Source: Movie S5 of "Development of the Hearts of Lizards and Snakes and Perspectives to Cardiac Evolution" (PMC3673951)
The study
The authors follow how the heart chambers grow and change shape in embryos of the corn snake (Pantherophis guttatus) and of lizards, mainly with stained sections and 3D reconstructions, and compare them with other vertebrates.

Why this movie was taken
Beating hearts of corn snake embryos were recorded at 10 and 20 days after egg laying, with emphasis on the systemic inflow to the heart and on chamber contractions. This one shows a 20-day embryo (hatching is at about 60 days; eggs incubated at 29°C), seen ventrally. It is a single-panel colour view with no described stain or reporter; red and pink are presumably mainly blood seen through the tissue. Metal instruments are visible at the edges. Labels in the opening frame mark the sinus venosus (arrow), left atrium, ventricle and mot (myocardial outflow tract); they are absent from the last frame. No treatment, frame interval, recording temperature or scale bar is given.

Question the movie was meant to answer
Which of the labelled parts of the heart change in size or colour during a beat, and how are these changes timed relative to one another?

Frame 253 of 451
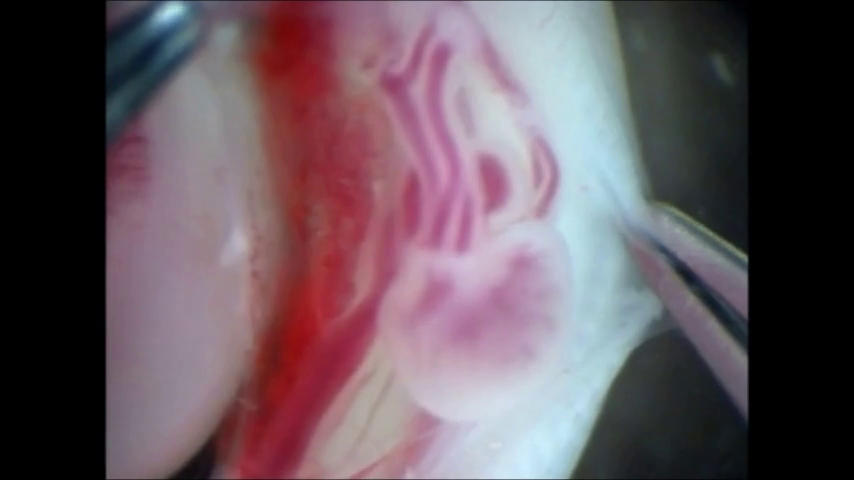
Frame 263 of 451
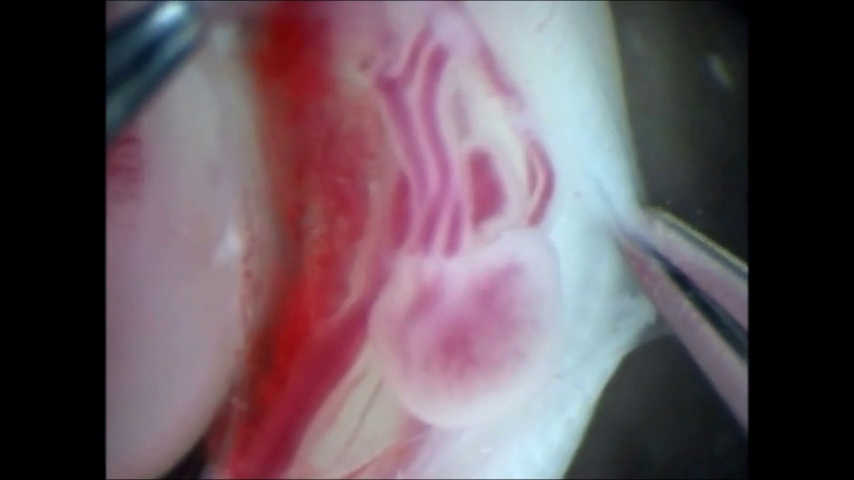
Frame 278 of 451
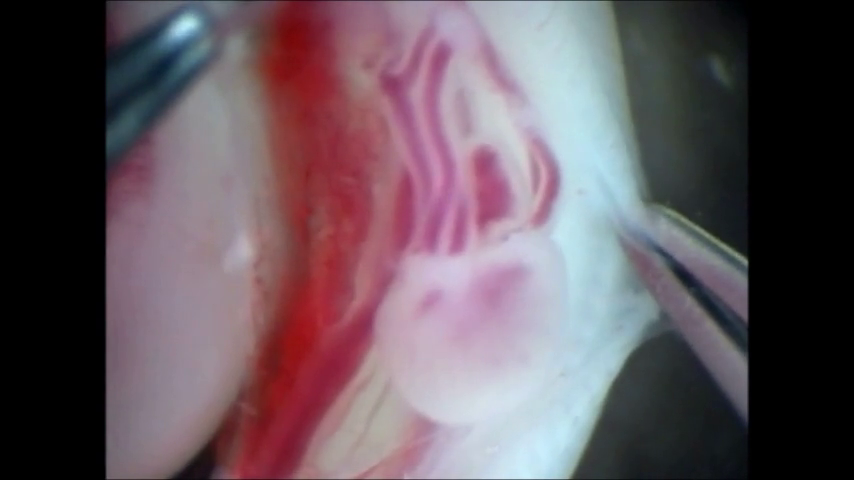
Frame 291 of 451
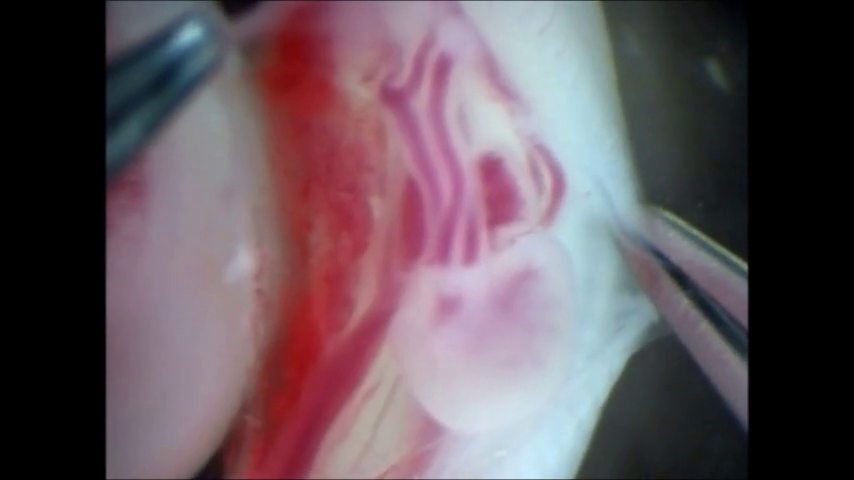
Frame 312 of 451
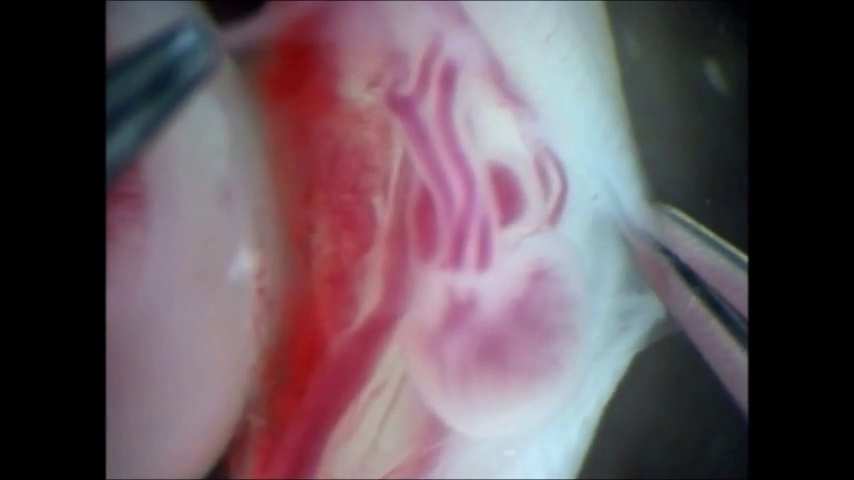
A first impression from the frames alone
The outflow end regains blood while the ventricular body is still contracted and before the atria empty. Seen in frames: after ejection the tract is white and its root patch smallest. The patch then grows and the tract loses whiteness, while the apex and body of the ventricle stay pale and the left atrium is still full. The same order recurs around frames 223-236, 335-348 and in the last cycle. The blood therefore does not come from atrial contraction. Inference: the outflow myocardium relaxes early and draws blood back from the arteries, or takes residual blood from the ventricular base. The first would mean slight diastolic regurgitation at this stage, before outflow closure is competent. The second would be redistribution inside the ventricle. Which it is bears on whether the embryonic outflow tract works as a contractile valve.

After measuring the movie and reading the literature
Heart's exit channel refills before the atria squeeze
In three films of 20-day corn snake embryos, the patch at the ventricle's exit regains a quarter to three-fifths of its redness, in 14 of 14 beats, before the upper chambers squeeze; where that blood comes from is not settled, though the ventricle side looks more likely than the arteries.

The snake heart at 20 days has an undivided ventricle, and its muscular outflow tract is being absorbed into it. The first reader saw the outlet regain blood before the atria emptied.

Two tests that a source would need are missing: direction of flow, and separation of blood change from roll of the heart. So I claim timing, not cause.

The timing is real. In S5, in 5 of 5 beats, the root patch regains 41-56% of its cycle range before the left atrium falls, the white tract 42-54%, and the mid body -4 to 0%. The patch grows 4.6- to 9.4-fold in area. In S4 (4 of 4 beats) the tract streak regains 31-36% and the root 22-28%; in S6 (5 of 5) the outflow patch regains 55-61%. That is 14 of 14 beats in three films, of an unknown number of embryos. The pale body is less general: 9 of 14, since in S6 the body also regains 37-41%. The 10-day films decided nothing.

Where does the blood come from? The left base reddens first, 8-10 frames before the outlet, in 10 of 10 beats of S5 and S6. In S5 it then fades while the outlet gains, in 5 of 5 beats (correlation -0.85 to -0.99). In S6 it does not fade in any of 5. In S5 the left base loses only 21-85% of what the patch gains. So exchange within the ventricle is my leading reading at about 40%, and passive inflow from the atria adds 25%. A lumen joining the two regions exists at this age.

Arterial backflow is not excluded (15%). Against it, a pale band persists, and the root-artery lumen changes by only -2.5 to +0.4%. For it, the upper-artery red fraction falls in 4 of 5 windows, the right-artery index in 2 of 5, and arterial end boxes, which move, drop in S4 and S6. Roll or wall thinning stays at 20%. Pallor cannot show that the body is 'still contracted'.

The source paper passages and figures I opened give sequential contraction only. The nearest paper opened has the chick outflow as a contractile valve without significant backflow. What is left as new is the early refilling of a snake outlet, a modest and repeatable detail.

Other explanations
1) Passive filling from the atria before they contract, about 25%. For: S6 body regains 37-41%, left base 47-52% (5 of 5). Against: S5 and S4 body 0-9% (9 of 9), and left atrium keeps rising in S5. 2) Arterial backflow, about 15%. For: unbalanced gain in the outlet; horns growing toward the arteries; arterial valves form about day 35; upper-artery red fraction falls in 4 of 5 S5 windows (by under 1 to 7%; rises 10% in one); right-artery index falls in 2 of 5 (by 31 and 45% of range); arterial end boxes drop in S4 and S6 during this phase, though those boxes move. Against: no front crosses the pale band; root-artery lumen fraction changes only -2.5 to +0.4% (falls in 3 of 5); left-artery index rises in 5 of 5. S6 lumen area rises in diastole, but that box may include the filling atrium. 3) Optical effect, wall thinning or roll, about 20%. For: opposite phases of two patches in S5 are what roll would give, and S6 does not repeat them; sharpness rises slightly in 5 of 5. Against: outlet reddening appears from three viewing directions and the patch area grows several-fold.

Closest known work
Nearest: PMC3402486, opened by keyword: HH18 chick outflow closes proximal to distal as a primitive valve, stays closed about half the cycle, no significant backflow. Same: contracting, closing outflow tract. Different: bird, earlier stage; no refilling before atrial contraction in the passages read. What is left as new is that timing in a snake outlet. PMC3439475, opened by keyword: ectotherm ventricles activate from base to apex, zebrafish outflow later than apex, left-to-right reported only in broad-hearted turtles. Same: a late outflow fits. Different: electrical activation, and the turtle limit speaks against assuming left-to-right order in a snake. PMC3951091, opened by keyword: no regurgitation in mouse embryos, and outflow signals may be misread as atrioventricular regurgitation. Same: caution on regurgitation. Different: mouse Doppler. Seen only as search results: PMC12407944, PMC6463052, PMC6889516. Six searches found no report of snake outlet refilling, which is not proof that none exists.

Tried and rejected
First registration hit its search limit, with jumps after about frame 360; replaced by sequential tracking. First S4 tracking failed (0.30), redone, still poor late (0.54 at frame 430), after the atrial fall of the last beat. S1 kymograph rejected: the path crosses other chambers as the heart moves. Single arterial end boxes move with the heart, so their fall is reported but not relied on. My own first reading, redistribution alone at 60%, was lowered because S6 lacks the left-base fading and the S5 sums do not close. 'Atria do not contribute' narrowed to 'not by atrial contraction'. Not run: roll correction, a separate ventricle-outline measure of relaxation.

